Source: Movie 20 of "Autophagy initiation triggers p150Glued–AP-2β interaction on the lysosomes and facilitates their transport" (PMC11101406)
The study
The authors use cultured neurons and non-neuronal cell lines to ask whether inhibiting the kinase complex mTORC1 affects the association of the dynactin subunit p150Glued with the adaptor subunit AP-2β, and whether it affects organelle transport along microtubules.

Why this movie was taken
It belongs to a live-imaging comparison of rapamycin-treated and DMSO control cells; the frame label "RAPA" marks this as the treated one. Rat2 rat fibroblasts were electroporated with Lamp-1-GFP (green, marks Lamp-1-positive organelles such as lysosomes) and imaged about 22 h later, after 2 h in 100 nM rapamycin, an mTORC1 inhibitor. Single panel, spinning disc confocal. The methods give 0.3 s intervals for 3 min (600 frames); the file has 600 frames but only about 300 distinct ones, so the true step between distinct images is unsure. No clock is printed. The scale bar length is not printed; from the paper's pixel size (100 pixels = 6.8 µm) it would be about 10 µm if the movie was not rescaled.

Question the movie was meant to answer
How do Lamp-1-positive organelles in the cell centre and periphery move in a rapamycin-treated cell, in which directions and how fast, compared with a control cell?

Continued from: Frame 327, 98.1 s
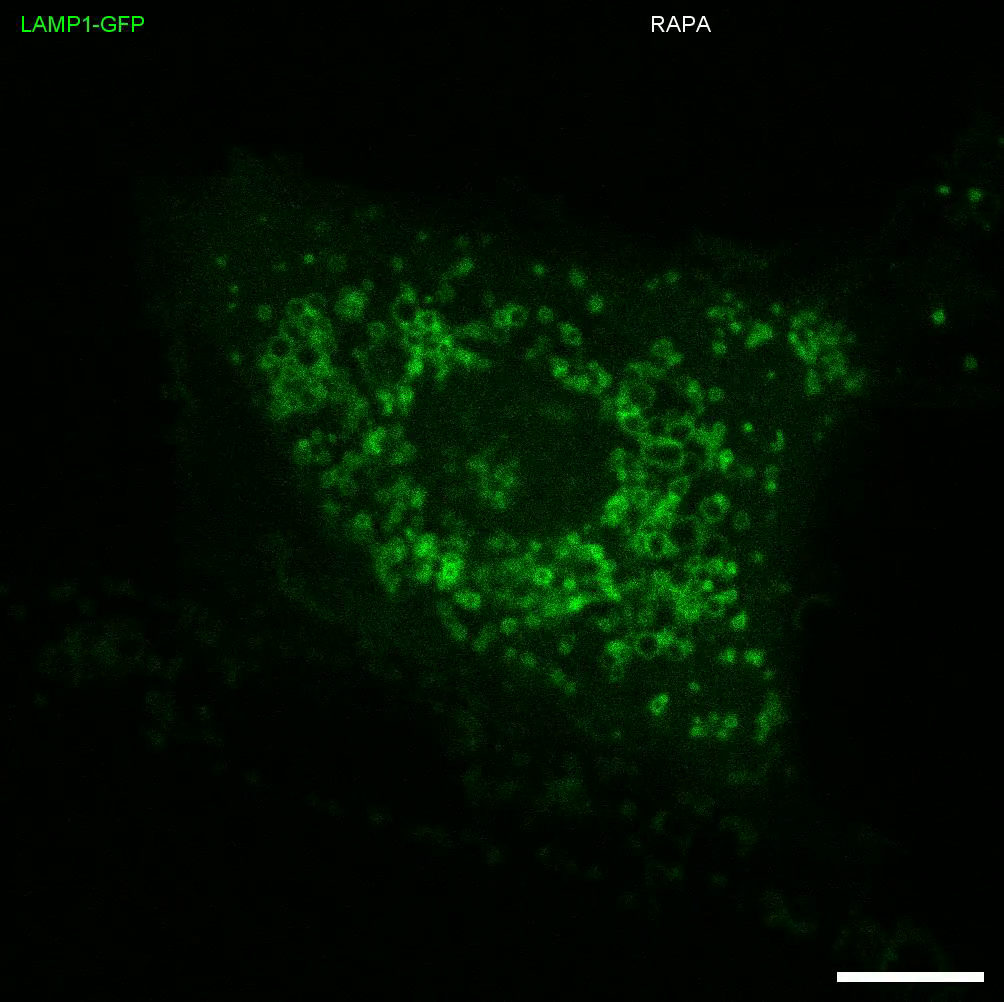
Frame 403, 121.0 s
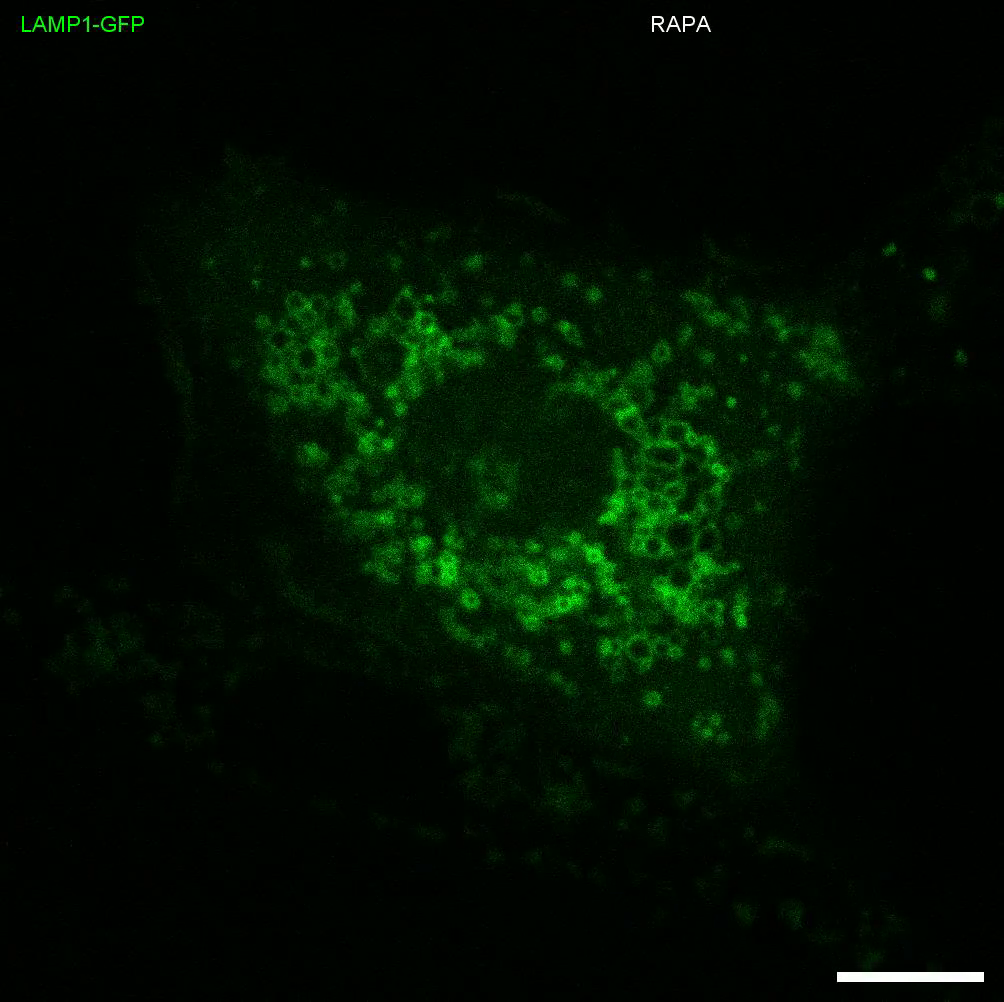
Large Lamp-1 compartments beside the nucleus are held in place, and their packing becomes visible. By about 113 s, the group on the nuclear flank appears as a honeycomb of touching rings with unlabelled lumens. An elongated ring and a round one below it, about 2.5 µm across, neither move apart nor draw together, and only the contrast of their rims rises. The focal plane is therefore probably reaching their widest level, rather than the organelles gathering. Crowding or membrane contacts could hold these large compartments, and no fusion between them is evident.

Along the group's outer side, smaller organelles again line up in an arc by about 117 s. This arc lies roughly 2 µm closer to the nucleus than the earlier ones and hugs the rims of the large rings, so the edge of that packed group explains it as well as a shared microtubule does.

Near the lower corner, the spread-out row gathers into a small cluster. The lysosome that met a small partner is round again by about 112 s, with no separate partner visible, which fits fusion but also separation out of focus. The upper corner's tip group blurs and dims, so its apparent compactness cannot be read as gathering. Local regrouping thus continues, without obvious net movement toward the nucleus.

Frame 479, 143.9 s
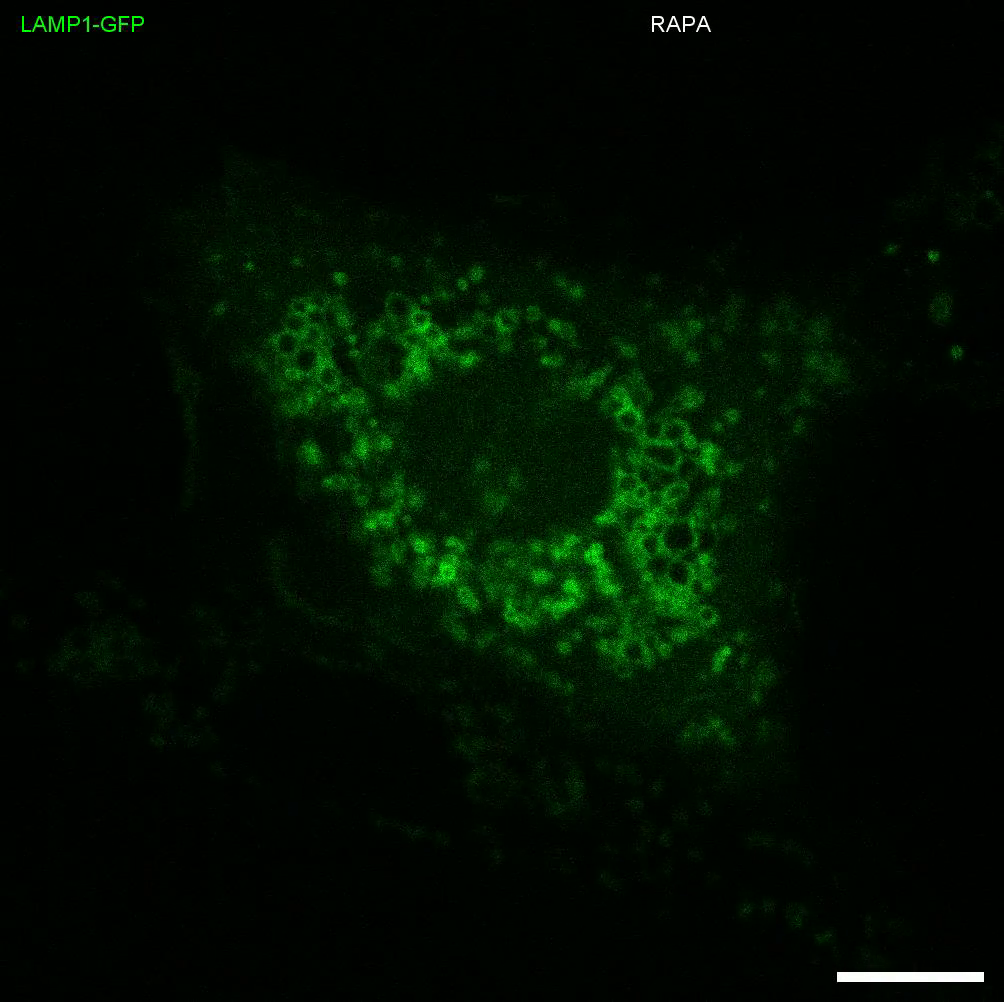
The lysosome that stalled near the lower corner re-engages transport and enters the central group, the longest run followed so far. It holds place until about 133 s, then covers about 5.5 µm by 143 s. The first part runs around the nucleus at about 0.5 µm/s and brings it against an elongated Lamp-1 body at about 140–141 s. It does not stay there. It separates from that body, turns inward and speeds up to about 1 µm/s, reaching the rim of the central group by about 143 s, where it touches organelles and is no longer a separate ring.

The last leg brings it about 2 µm closer to the nucleus, so dynein with dynactin is the likelier motor there, while the first, sideways leg leaves the motor open. The turn after contact could be a switch between microtubules. A rest of nearly two minutes ending in an inward run argues for reversible tethering or motor inactivity, not permanent arrest under rapamycin.

The outer arc breaks up by about 132 s, leaving a compact cluster. Beside the nucleus, the elongated ring and the large round rings stay anchored and keep their size. Both corner groups look looser and dimmer, at least partly from a focal change, so their fading is not evidence of inward transport.

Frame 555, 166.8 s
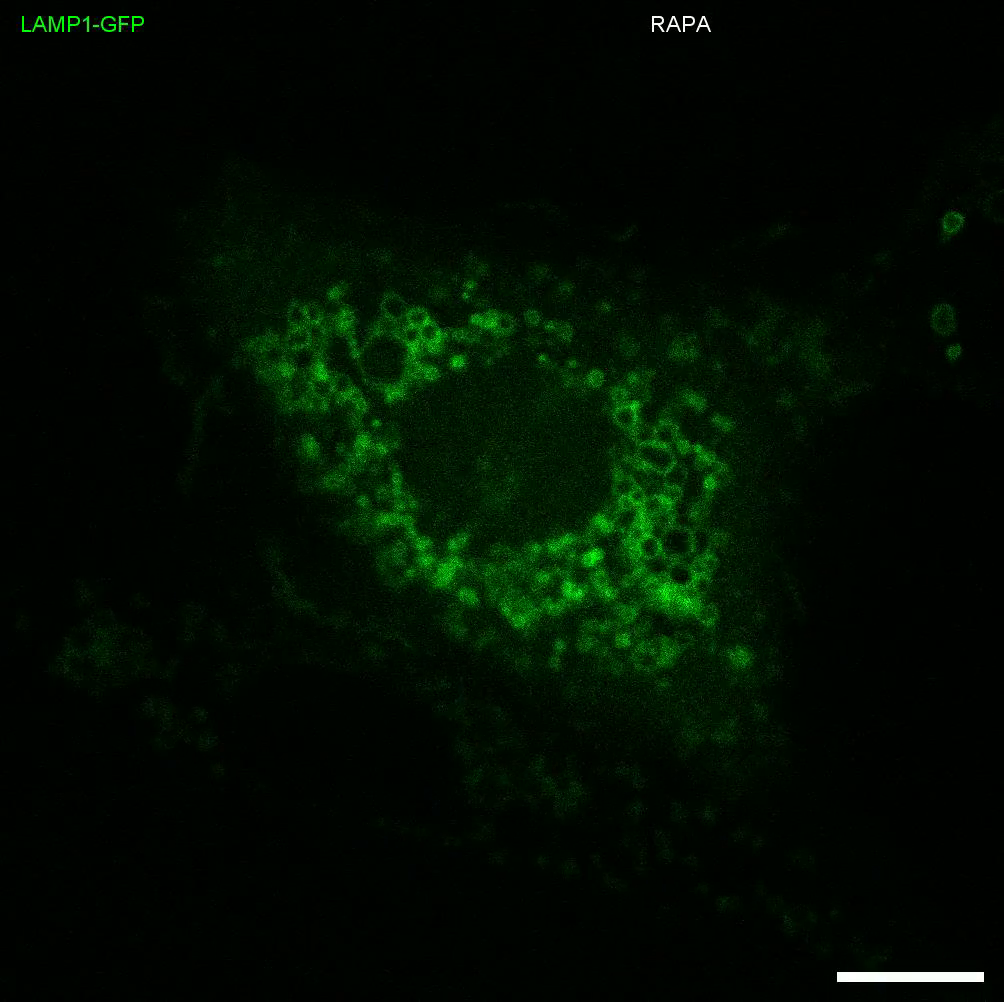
The Lamp-1 organelles around the nucleus keep rearranging locally, with no long run standing out. The lysosome that ran in from the lower corner stays at the rim of the central group until about 150 s, then cannot be told from its crowded neighbours. Arrival thus ends in retention, though docking and fusion cannot be separated.

On the upper nuclear flank, a compartment about 3 µm wide, whose rim was already partly visible, is clearly outlined by about 155 s and then persists. It may be a swollen endolysosome. A round patch lay there throughout, so it has come into focus rather than newly formed. The spots over the nucleus and in the thin periphery also fade as the nuclear outline sharpens, so the corner loss is probably a focal shift and not inward transport.

The elongated body that the running lysosome brushed past looks ring-like and double near 147–148 s, compacts by about 151 s, stretches and branches again at about 153–160 s, and ends rounder and roughly 1 µm farther out. It is probably several organelles making and breaking contact. Along the upper nuclear edge, an elongated organelle or short row gives way to separate spots, consistent with parting along a shared track. The elongated ring and the large rings below it remain anchored, so local retention continues beside motor activity.

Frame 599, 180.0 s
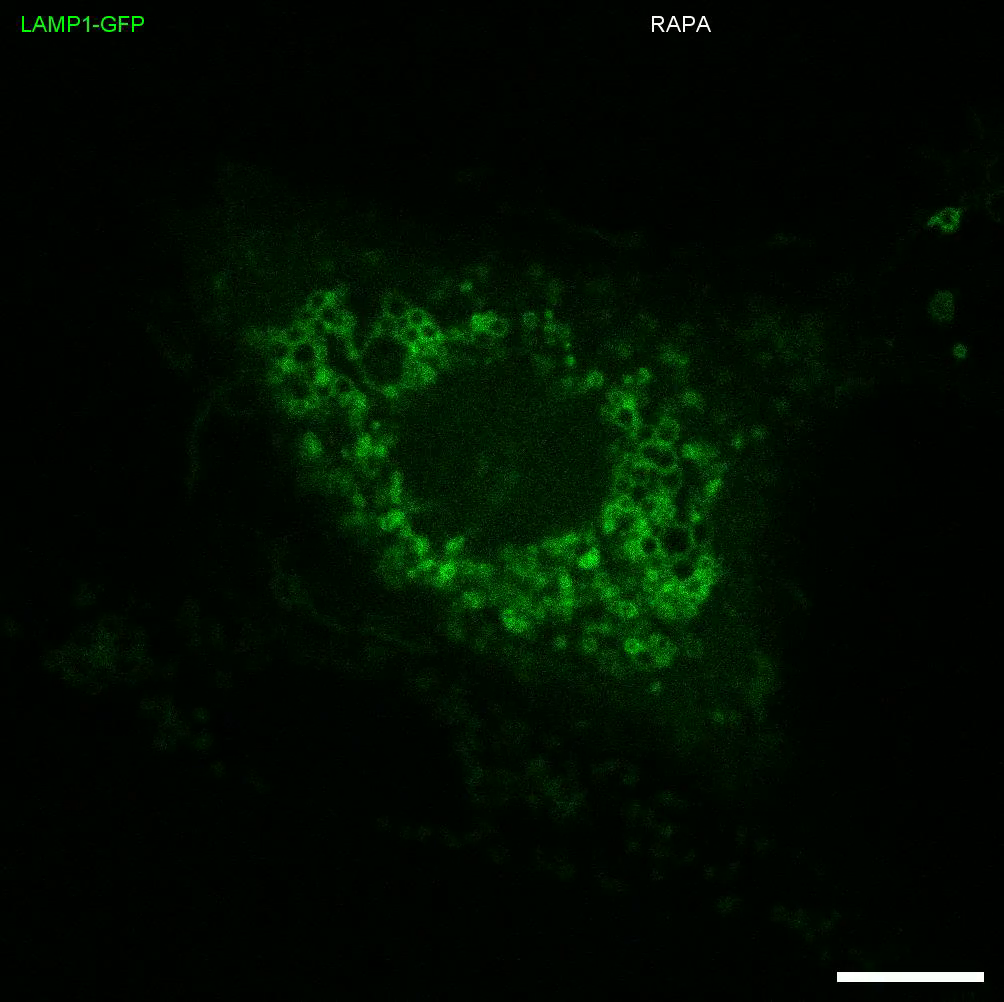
The anchored Lamp-1 compartments keep their places around the nucleus while smaller organelles regroup between them. The 3 µm compartment on the upper nuclear flank, the elongated ring and the large ring below it persist throughout, consistent with tethering or crowding. Above the nucleus, small scattered organelles form a short column by about 178–180 s, probably along a shared microtubule, although no track is labelled.

The separate body outside the central group, which the running lysosome had brushed past, stretches briefly near 169 s, shifts outward by less than 1 µm, and fades by about 178 s. It has probably left the focal plane, as the corner clusters did before it.

Over the three minutes, this rapamycin-treated cell shows mostly local jostling and long rests, with occasional runs of about 0.4–1 µm/s. The runs went outward toward a corner, sideways along the margin, and inward to the central group, two inward ones being the fastest followed. Motors therefore still work in both outward and inward travel after 2 h of treatment, with no net perinuclear collapse that the focal shift would let us see. Whether rapamycin changes run frequency, speed or direction needs many cells of each treatment.

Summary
Lamp-1 organelles in this rapamycin-treated fibroblast alternate between retention and transport. In fibroblasts generally, kinesins and dynein-dynactin carry them along microtubules, while tethers and crowding hold them. Neither motors nor tracks are labelled here.

At 0 s, organelles crowd around the nucleus and occupy two corners. One large lysosome pauses, runs about 3 µm toward the lower corner by 12 s at roughly 0.4 µm/s, then mostly rests. It meets a small Lamp-1 organelle at about 92 s. Between about 133 and 143 s it runs again, about 5.5 µm, first around the nucleus at 0.5 µm/s, then past an elongated body and inward at about 1 µm/s to the rim of the central group. On the opposite flank, another ring runs nearly 3 µm inward at about 0.9 µm/s (21.6–24.6 s). Meanwhile, the corner clusters regroup, the upper one forming a row by about 72 s that opens by 88 s. Arcs form and disperse beside the central group, and large rings near the nucleus stay anchored.

The corners dim steadily from early on, the lower one first, to about a quarter to a third of their starting signal, while the perinuclear signal hardly changes and the nuclear outline sharpens. The focal plane has probably risen, so the final perinuclear appearance does not show inward transport.

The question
The movie answers partly. Central organelles mostly jostle or stay anchored. Peripheral ones exchange places and make short shifts inward, outward and along the edge. The runs followed by eye reached about 0.3–1 µm/s, and the two fastest went inward. Automatic linking over the first 90 s found straight 3 s runs above 0.4 µm/s in every direction (34 inward, 26 outward, 46 sideways), without a clear bias. All 600 images in the file differ and motion advances evenly, so 0.3 s steps are likely, and the scale bar measures 10 µm at the paper's pixel size.

The DMSO movie shows one cell that also holds a perinuclear mass and groups near its ends. The same linking gives about 6 such runs per 100 tracks in both cells, with 25 inward, 23 outward and 14 sideways in DMSO. Fast transport is thus not visibly lost under rapamycin. One cell each, different cell shapes, crowding errors and the focal shift prevent any claim about a drug effect on speed, frequency or direction.

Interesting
First, large clear-lumened compartments pack beside the nucleus in a honeycomb that sharpens as focus rises, one about 3 µm wide. Such large clear rings are not evident in the DMSO cell, though its focal plane may miss them. They could be swollen endolysosomes or autolysosomes, caused by rapamycin, Lamp-1 overexpression or electroporation. Their presence is fairly certain, their cause unknown. Endogenous Lamp-1, LC3 and a fluid-phase cargo in z-stacks of treated and control cells would test this.

Second, one lysosome rested for nearly two minutes near a corner cluster and then left for the central group. Peripheral retention is thus reversible, perhaps through a tether or inactive motors. I am confident of the rest and the run, but not of the mechanism. Following such organelles with labelled dynactin, kinesin and tubulin would test it, and paxillin would show whether the corners hold them at adhesions.

Third, arcs recur on the outer flank of the central group (about 50, 74 and 117 s). The last lies about 2 µm closer to the nucleus, along the rims of the large rings, so a boundary made by packed compartments fits as well as a lasting track. Confidence is low, since tubules or chance alignment could look similar. Fast volumetric imaging with labelled microtubules and ER would distinguish these.

